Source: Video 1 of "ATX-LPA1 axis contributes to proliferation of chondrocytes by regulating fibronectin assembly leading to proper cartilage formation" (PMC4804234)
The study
LPA is a lipid signal made outside cells by the enzyme ATX; LPA1 is one of its receptors. The authors study this signalling in zebrafish and mouse cartilage, and in primary chondrocytes (cartilage cells) isolated from the rib cages of newborn mice.

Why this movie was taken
It is the control of a set of four. The cells are LPA1 +/- (heterozygous) chondrocytes in medium with 10% fetal calf serum, with no inhibitor; the other movies show LPA1 -/- cells, or LPA1 +/- cells with an LPA1 antagonist or an ATX inhibitor. Single panel, phase contrast (20x objective), no fluorescent marker, 37 °C and 5% CO2. Filming lasted 48 h; the video was reduced to 1.5 frames per hour, about 40 min per frame (73 frames). No clock or scale bar is visible in the first and last frames.

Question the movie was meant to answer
How do control chondrocytes behave over 48 h in serum, including their shape, size, attachment, any divisions and their timing, and any cell death?

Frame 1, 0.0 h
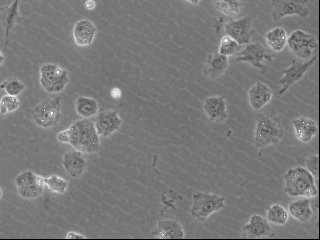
These chondrocytes, taken from newborn mouse ribs, have lost the collagen and proteoglycan matrix that encased them in cartilage and must now hold onto a flat dish, probably through integrins bound to serum proteins such as fibronectin. ATX normally makes LPA outside the cell by cleaving lysophosphatidylcholine. In other cell types, LPA1 then signals through G proteins to Rho, which drives actomyosin contraction and adhesion, and to Ras–ERK, which promotes proliferation. Serum can supply both LPA and ATX, and these heterozygous cells keep one working *Lpar1* allele, so the pathway should be available. The movie sets the baseline for attachment, shape and division against which receptor loss or inhibition will be judged.

Most cells are already attached and moderately spread: they are flat and phase-dark, with rounded or polygonal outlines, visible nucleoli and refractile granules that are probably lipid droplets or vesicles. A few are stellate or spindle-shaped with thin processes, either chondrocytes drifting toward a fibroblast-like form or contaminating fibroblasts. Cells sit singly or in small groups with much open substrate, so crowding should not yet limit growth. Two small, bright, round bodies are poorly attached or dying cells, or possibly mitotic, though they look small for that. No cell is clearly dividing yet.

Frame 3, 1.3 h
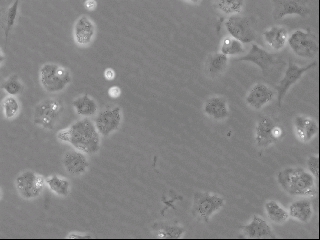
The stellate and spindle-shaped cells are actively rebuilding their edges, while most rounded chondrocytes stay anchored and change little. In the upper-right group, the stellate cell first draws out into narrow arms and then fills in as a broad, smoother sheet. The neighbouring spindle cell loses its ragged edge and extends a process toward the rounded cell below. This probably reflects actin-driven protrusion alternating with actomyosin retraction. LPA–Rho signalling could contribute, but this control alone cannot show that. A few compact cells elsewhere also become more angular. Softer outlines and fainter nucleoli partly reflect a focus shift, so I would not infer general flattening.

No division is evident. A second small round body now sits beside the one in open substrate, but the original kept its size, so they are unlikely to be daughters. Another came and went, and one settled on a spread cell, which suggests loose, probably dying or dead cells drifting in the medium. The earlier mitotic reading of the persistent body now looks less likely.

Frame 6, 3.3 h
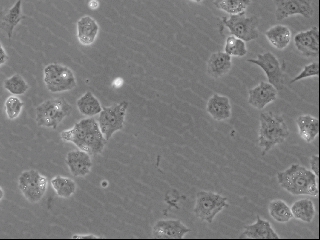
More of the chondrocytes are now remodelling their edges, though most stay where they attached. In the left-hand cluster, one rounded cell becomes angular, pushing out a pointed process toward open substrate and another alongside its large neighbour. The slender cell at the upper left broadens into a sheet. This probably reflects actin-driven protrusion followed by new adhesions; sharper focus exaggerates the crisp borders and nucleoli, but not the new processes.

The stellate and spindle cells remain the most motile. Between 2.7 and 3.3 h the spindle cell withdraws its long tail and shifts toward the edge of the field, while the stellate cell shortens an arm and elongates toward a rounded neighbour. Such abrupt tail retraction fits adhesion release under actomyosin tension, which LPA–Rho signalling may support.

No cell rounds up or divides. One loose body leaves a spread cell that stays intact, and another shifts about in open substrate, supporting weakly attached, probably dying or dead cells.

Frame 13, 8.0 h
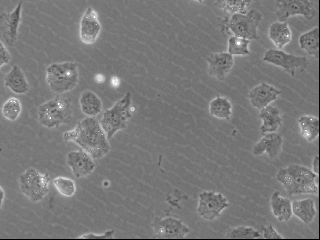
The control chondrocytes have begun to divide, so they can complete the cell cycle in serum. Between 3.3 and 4.0 h a triangular cell at the lower edge is replaced by two cells that fill its former outline and meet at a narrow bright junction. Between 5.3 and 6.0 h the large, ragged cell on the right becomes two small cells that are already flat, and by 8.0 h both have spread into ragged sheets. No rounded stage was caught in either case, so rounding, cleavage and first reattachment fit within about 40 min. Serum growth factors, perhaps including LPA through ERK, could support this proliferation.

The oval cell near the top may be taking in a loose round body, which touches its tip at 6.7 h and lies within its outline, dimmer, at 7.3 and 8.0 h. That would fit engulfment of a dead or dying cell, although a body resting on top would look similar. The stellate cell repeatedly changes shape and ends as a broad, short bar, while its spindle neighbour is gone by 4.0 h, probably out of the field. In the lower left, a small cell that had stretched a process to its neighbour withdraws it by 8.0 h and becomes smooth and bright-rimmed: retraction or possibly early mitotic rounding. No attached cell visibly dies.

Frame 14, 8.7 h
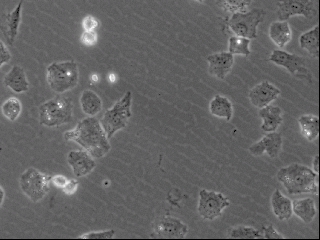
Two chondrocytes cleave within this single 40 min interval, the clearest divisions so far. The oval cell near the top, still spread at 8.0 h, and the small smooth cell at the lower left, already rounding then, are each replaced by a pair of round, highly refractile daughters pressed together. This settles the earlier doubt about the lower-left cell: its process withdrawal was preparation for division, not simple retraction. Probably most adhesions were released and the cortex stiffened as Cdk1 and RhoA–myosin activity rose, before a contractile ring pinched each cell in two. Both pairs lie along the mother's previous long axis, as expected if cell shape orients the spindle. The daughters have not yet respread, and final abscission cannot be judged here. The body that reached the top mother earlier can no longer be told apart from the bright daughters.

Division stays local: neighbouring cells keep their attachments, with only modest edge remodelling, such as a pointed tail on the isolated round cell. The loose bodies in open substrate persist, and no attached cell visibly dies.

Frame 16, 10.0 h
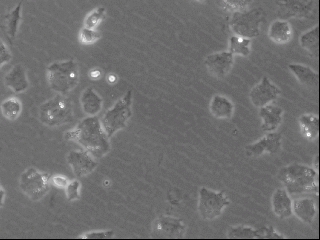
The newborn daughters are leaving mitosis and reattaching, and sisters do so at different speeds. In the top pair, the lower daughter flattens first and turns angular by 9.3 h. Its sister is still round then, but by 10.0 h has stretched away from the contact with a darker, thinner tip. It now shows a round refractile inclusion, possibly the loose body its mother took in. In the lower-left pair, one daughter is already a small, flat, angular cell, while the other stays bright and oval against its large neighbour. Falling Cdk1 activity probably lets cortical tension relax and integrin adhesions re-form, so Rac-driven protrusion can resume. Respreading here begins within about 40 min of cleavage but is incomplete after 80, slower than in the pair that was already flat at 6.0 h. The sisters still touch, so abscission remains unresolved.

The former stellate cell narrows to a spindle, then a wedge, as its body moves toward the field edge and its rear is pulled in. The isolated round cell has withdrawn its tail, and the pointed upper-right cell has rounded up. Either could be preparing to divide, although defocus brightens their rims. No attached cell visibly dies.

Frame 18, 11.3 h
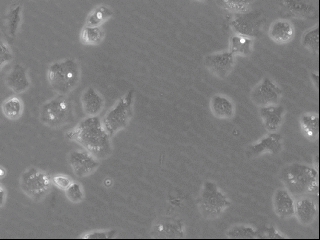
The newborn daughters are still settling: respreading has slowed and is unequal between sisters. In the lower-left pair, the daughter that flattened first fills out from a small angular cell into a rounder, larger one, while its sister stays bright-rimmed and only becomes eye-shaped, more than two hours after cleavage. The top sisters also broaden but remain thick and pressed together. Full spreading therefore takes hours, probably because new adhesions must mature before protrusions can hold their ground. Abscission is still unresolved.

The wedge-shaped cell migrates almost entirely out of the field, remaining the fastest mover while most chondrocytes stay put.

Neither division candidate divides. The isolated cell is briefly angular again, then smooth, and the upper-right cell stays round, so my suggestion of imminent mitosis weakens; low spreading is likelier. The granules that stand out in many cells at 11.3 h mostly reflect a focus change. The two loose bodies have left their spot, confirming weak attachment, and no attached cell visibly dies.

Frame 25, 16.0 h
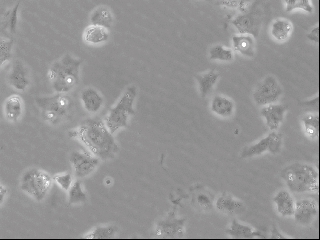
Two more chondrocytes divide almost together, and their daughters respread faster than the 8.7 h pairs. The fan-shaped cell below the square one is flat at 12.7 h and a pair of round daughters by 13.3 h, so rounding and cleavage fit within about 40 min. The lower-central cell is caught round and refractile at 13.3 h, the clearest mitotic rounding so far, and is two touching, already flattening cells by 14.0 h. The near-synchrony could be chance.

By 15.3 h open substrate separates the upper daughters, suggesting abscission is finished or nearly so, although a thin bridge could go unseen. One spreads into a pointed, stellate form and migrates away, while its sister stays beside the square cell. Post-mitotic spreading therefore need not take many hours; it varies between cells, probably with adhesion strength. The slow lower-left sister is now triangular, but the lower top daughter has become rounder and brighter again, while its sister flattens. In that flatter sister, the large round inclusion breaks into smaller granules from 14.0 h, as expected if an engulfed body were being digested, though focus also shifts.

The isolated candidate still has not divided, and no attached cell visibly dies.

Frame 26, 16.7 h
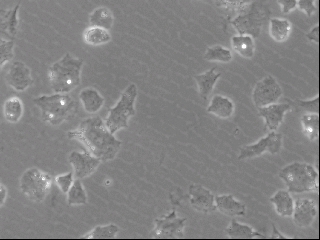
The chondrocytes mainly extend and reshape their edges in this interval, with one probable new division. At the top right, a cell that was flat at 15.3 h has drawn into an arch by 16.0 h and is two bodies meeting at a narrow bright contact by 16.7 h. This is probably cleavage, although the field edge cuts across both bodies.

The isolated cell pushes a pointed corner toward the stellate daughter, and the rounded upper-right cell squares off along its upper edge. Neither is rounding up for mitosis, which further supports low spreading. At the right, the triangular cell and the cell at the field edge each extend a thin process into the gap between them. Actin-driven protrusion with new adhesions probably underlies these changes. Sharper focus makes borders crisper across the field, so I discount general flattening.

The lower-central daughters now lie flat and ragged-edged beside each other, while the lower top daughter stays thick and refractile, so respreading remains uneven. No attached cell visibly dies.

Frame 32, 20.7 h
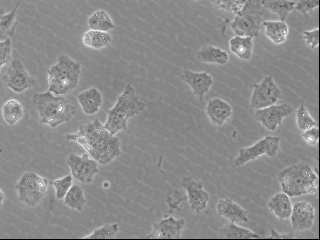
A chondrocyte at the right field edge probably divides, and its daughters respread unevenly. The bright-rimmed, granular cell is single at 19.3 h and two refractile bodies pressed together at 20.0 h. By 20.7 h the upper one is a flat triangle while the other stays thick, with a bright granule that may be an inherited vesicle or droplet. Because the edge cuts across them, a second cell moving in is not excluded.

The earlier lower-central sisters now part: they touch until about 18.7 h, then one elongates and the other shifts toward a cell below, so abscission is probably complete. The top sisters still touch 12 h after cleavage, though the upper flattens into an angular shape, so staying paired may reflect adhesion or low motility.

The stellate daughter migrates further from the isolated cell behind a new pointed process, while the triangular cell loses its contact with the elongated cell below. The crisper nuclei and borders from 20.0 h mostly reflect refocusing. No attached cell visibly dies.

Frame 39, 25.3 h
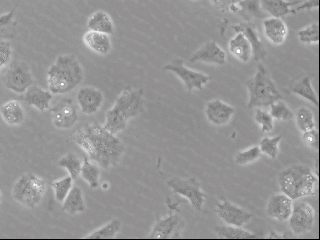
The chondrocytes are proliferating strongly in serum, with four divisions in under five hours and rapid respreading. In the left cluster, a broad cell under the large granular one pulls in and rounds at 21.3 h and is two cells by 22.7 h. Its conspicuous bright granules stay with one daughter, so vesicles or droplets appear to be shared unequally. The cell above the lower-left sisters is flat at 23.3 h, a round pair by 24.0 h and two flat, pointed cells by 24.7 h.

At the right, the triangular and elongated cells each become two small angular cells between 24.7 and 25.3 h, so cleavage and reattachment again fit within about 40 min. Both can be followed back without a break to the sisters born near 6.0 h. Each therefore completed a cycle of about 19 h, and their shared timing suggests inheritance from the mother or a common environment. Frequent division fits mitogenic serum, with LPA only a possible contributor.

The stellate daughter elongates as it migrates, while the isolated cell remains undivided and the top sisters still touch. At the top edge, a granular, ragged cell dwindles to a small refractile clump with dark specks. It may be withdrawing over the edge or dying, so one death cannot be excluded; no other attached cell visibly dies.

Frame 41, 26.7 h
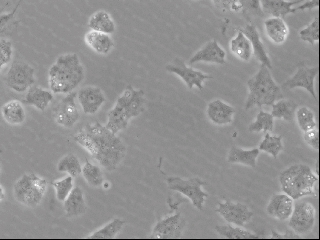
The four young daughters at the right are re-establishing their hold on the dish, and this takes longer than their first reattachment. In the lower pair, the rod-shaped sister fans out into a broad sheet by 26.7 h, while the other replaces its few points with many short spikes around its edge. In the upper pair, one sister widens its base and the other becomes paler and flatter. Short actin-driven protrusions probably probe in several directions, and those that form integrin adhesions are kept. The lower sisters still meet at a narrow point, so I cannot tell whether abscission is complete.

Nearby cells also migrate: the field-edge cell moves inward behind a long process aimed at the large triangular cell, while the spindle cell beside the granular one lengthens until its tip reaches that cell's apex.

No new division is evident. The top sisters still touch 18 h after cleavage, the isolated cell remains undivided, and no attached cell visibly dies.

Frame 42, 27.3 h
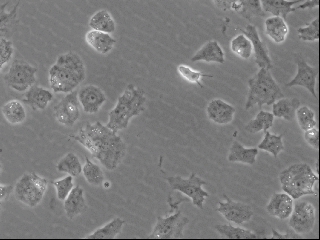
The stellate cell near the isolated round cell abruptly gives up its spread shape and is probably entering mitosis. Within 40 min its broad, many-pointed sheet collapses into a small, thick, refractile oval, leaving two thin straight fibres where its arms had reached. These look like retraction fibres, membrane still tethered to old adhesion sites, which in other cells help orient the spindle and guide respreading (PMC7614879). Rising RhoA–myosin tension and adhesion release would explain the speed. It remains elongated and single, so an exaggerated migratory retraction or detachment before death is possible. It can be followed back, frame by frame, to the daughter born near 13.3 h that migrated away from its sister, so mitosis now would mean a cycle of about 14 h.

Among the young daughters at the right, one upper sister fills in its ragged edge and stretches a lobe away from its sister, continuing to spread. Sharper focus explains most of the crisper borders and nucleoli elsewhere. No cleavage or confirmed death is visible.

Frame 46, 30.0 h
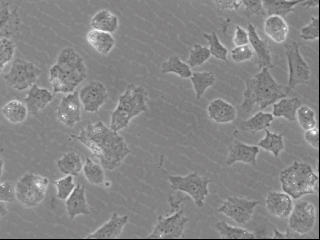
Three chondrocytes divide between 27.3 and 28.0 h, the tightest cluster of divisions so far. The collapsed oval cell is replaced by two flattened daughters along its long axis, so its retraction was mitotic, not a step toward death. The triangular cell above it and the granular round cell beside the elongated one also become pairs. The triangular and oval cells both trace back to the sisters born near 13.3 h, so each completed a cycle of about 14 to 15 h, and their near-synchrony fits shared birth timing. The granular cell is the square cell present from the start, so it took at least 27 h to divide; cycling is far from uniform.

The oval cell's daughters are already flat at 28.0 h, perhaps guided by the retraction fibres. The triangular cell's daughters start thick but spread by 28.7 h, one stretching into a pointed form. The granular cell's daughters stay thick and pressed together at 30.0 h, with the conspicuous bright granule in the lower one, again suggesting unequal inheritance. Respreading thus seems to vary more between families than within them here.

The cell at the right edge lengthens and meets the large triangular cell. The isolated cell remains undivided, and no attached cell visibly dies.

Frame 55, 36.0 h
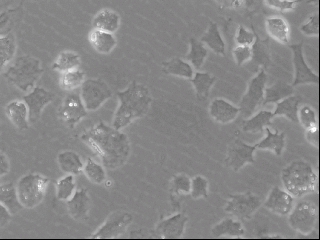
The chondrocytes keep proliferating, with three clear divisions between 34.0 and 36.0 h and another probable one earlier. The large granular cell in the left cluster gives up its broad, ragged sheet and is replaced by two thick, refractile daughters stacked along its former long axis. Most of its bright granules are in the lower daughter, matching their place in the mother, so position before cleavage may explain unequal inheritance. The large triangular cell at the right contracts at 34.7 h and by 35.3 h is two flat cells sharing a straight border within its former outline. The lower-central stellate cell draws in at 35.3 h and is two small, flat, touching daughters by 36.0 h. It is one of the sisters born near 14.0 h, giving a cycle of about 22 h, while its sister, now broad and pale, has not divided; sisters need not keep time together.

A lower-edge cell rounds up brightly at 32.7 h and is much smaller and flat at 33.3 h, probably having left a sister beyond the edge. A top-edge cell draws in and thickens at 36.0 h, perhaps for mitosis.

The granular sisters born near 28 h have slowly become angular but still touch. The top sisters remain undivided 27 h after cleavage, but so do the better-spread lower-left sisters of the same age, so poor spreading alone does not explain the delay. Fainter nucleoli mostly reflect focus. No attached cell visibly dies.

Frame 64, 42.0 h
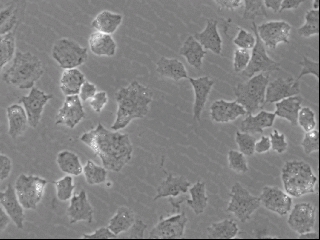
The chondrocytes are still cycling at 42 h, with four clear divisions and one probable one. In the left cluster, the smooth cell to the right of the granule-bearing one draws in at 41.3 h and is two small daughters by 42.0 h. It can be followed from the start without dividing, roughly doubling in area, so it waited at least 41 h. The granule-bearing daughter born near 22 h and its granule-poor sister, on the opposite side, both remain undivided. At the right, one of two joined stellate cells is a round, refractile pair by 40.7 h; its partner is round at 41.3 h and cleaves by 42.0 h. They are the sisters born near 25.3 h, so their cycles took about 15–17 h and kept almost the same timing. A lower-edge cell becomes two touching cells between 38.0 and 38.7 h, and the top-edge cell that had drawn in is probably two by 36.7 h, separated by a straight border.

The large granular cell's daughters diverge: the upper is a broad sheet by 37.3 h, the granule-rich lower stays compact, probably from weaker or slower adhesion. The thick upper-right cell flattens without dividing, so refractile rounding alone does not predict mitosis. The top sisters remain paired, now more angular. No attached cell visibly dies.

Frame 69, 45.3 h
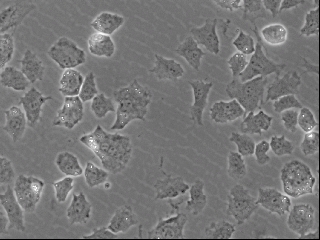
The chondrocytes are still dividing after 45 h, with two clear divisions and a probable third beginning, so open substrate and serum still support proliferation. At the left, a broad ragged cell contracts and thickens at 43.3 h, then is two angular cells by 44.0 h, which flatten beside each other. This cell has been in the field from the start and had grown about twice as wide and tall before dividing, so some chondrocytes enlarge for almost two days before mitosis. At the right, a polygonal cell is still flat at 43.3 h but has become two round, refractile daughters at 44.0 h. Both are flattening by 44.7 h, one fitting along its spread neighbour, so detachment, cleavage and reattachment take under about 80 min. It is one of the upper pair born near 25.3 h, giving a cycle of about 19 h, while its sister remains undivided.

The upper-right granular cell rounds up between 44.7 and 45.3 h, losing its ragged edge, probably through mitotic cortical tension and adhesion release. Because this same cell was earlier thick and then flattened without dividing, cleavage must be seen to confirm mitosis.

The left-cluster daughters born near 42 h spread and separate, so abscission is probably complete. The top sisters remain paired and undivided over 36 h after cleavage. No attached cell visibly dies.

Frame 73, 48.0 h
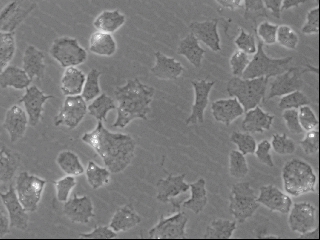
The upper-right granular cell completes mitosis, confirming that its rounding at 45.3 h was mitotic. By 46.0 h it is two touching daughters with short spikes, so cleavage and first reattachment fit within about 40 min. The daughters then become smoother and less refractile but stay pressed together to 48.0 h. Early grip is thus fast, whereas full spreading and parting are slow, and abscission is unresolved. The conspicuous granules lie in the daughter on the side they occupied in the mother, supporting inheritance by position.

Elsewhere, chondrocytes mainly remodel edges. A young left-cluster daughter extends toward the apex of the large granular cell, and the flat cell below the new daughters shows a concave edge, probably actomyosin tension between adhesions. Fainter nucleoli at 48.0 h reflect focus.

The top sisters remain paired and undivided about 39 h after cleavage, as do the lower-left sisters, and the isolated cell has not divided at all. Over 48 h, then, these controls stay mostly attached and divide repeatedly but very unevenly: families that divide twice take about 14–22 h, while other cells first divide only after 28–46 h or not at all. No attached cell clearly dies, apart from the uncertain top-edge clump. This sets the baseline, but cannot itself show dependence on LPA1.

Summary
Rib chondrocytes freed from cartilage matrix had to hold onto a flat dish, probably through integrins bound to serum proteins, while serum supplied growth factors and probably LPA and ATX. At 0 h most were attached, flat and rounded or polygonal, and a few were stellate or spindle-shaped. For the first hours the motile cells mainly rebuilt their edges, probably through actin-driven protrusion and actomyosin retraction. Division began at 3.3–4.0 h and again by 6.0 h, then as an unmistakable pair of cleavages at 8.7 h. Further divisions came near 13–14, 16–17, 20–25, 28, 33–36, 38–42 and 44–46 h. Cells rounded or drew in, cleaved and began reattaching, often within 40–80 min, whereas full spreading and separation could take hours. Numbers in the field rose from roughly 35 to 60, though migration across its edges contributes. By 48 h many cells touched neighbours, yet open substrate remained and most were still flat and attached.

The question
The movie answers this well for attachment, shape and division timing, less so for size and death. Control chondrocytes stay attached and spread, remodel their edges and shift between rounded, polygonal and stellate shapes (compare 0, 30 and 48 h). Some established cells enlarge greatly; one roughly doubles its width and height before dividing at 44.0 h. New daughters start small, and there is no scale bar. I count 23 clear and 4 probable divisions, best shown at 8.7, 13.3–14.0, 28.0, 44.0 and 46.0 h. Daughters followed to a second division took about 14–22 h: 19 h for the sisters born at 6.0 h, 14–15 h for those of 13.3 h, 22 h for one of 14.0 h, and 15–19 h for three of the four born at 25.3 h. Other cells present from the start first divided only at 28–46 h, and the isolated cell never did. No attached cell clearly died; a granular top-edge cell shrank to a clump near 25 h and may have died or withdrawn, and loose bodies were probably dead or dying. Dependence on LPA1 requires the other movies.

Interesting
Sisters sometimes keep time and sometimes do not. Three traced pairs divided within about 40–80 min of each other (25.3, 28.0 and 40.7–42.0 h), suggesting inherited timing, but in two pairs one sister divided and the other had not by 48 h. Both pairs born at 8.7 h stayed undivided for 39 h, although the lower-left sisters spread better than the top ones, so poor spreading alone is an unlikely cause. In other cell types, daughters of one mitosis can make different choices between cycling and quiescence (PMC8703172). The lineages are fairly firm, the cause a guess. FUCCI and p21 reporters with nuclear tracking every 5 min would test it.

Bright granules repeatedly go mainly to one daughter, on the side they occupied in the mother where this could be seen (36 and 46 h; also unequal at 21–24 h). This may be passive inheritance by position, and could leave sisters with unequal metabolism. I am moderately sure of the asymmetry, not of its effect. Lipid-droplet and lysosome dyes with lineage tracking would test both.

A chondrocyte may have engulfed a dead cell: a loose body merges with the top cell at 6.7–8.0 h, and after division one daughter holds a round inclusion that breaks into granules from 14 h. Confidence is moderate, because phase contrast cannot separate inside from on top. Labelled dead cells and a pH-sensitive dye would test it.

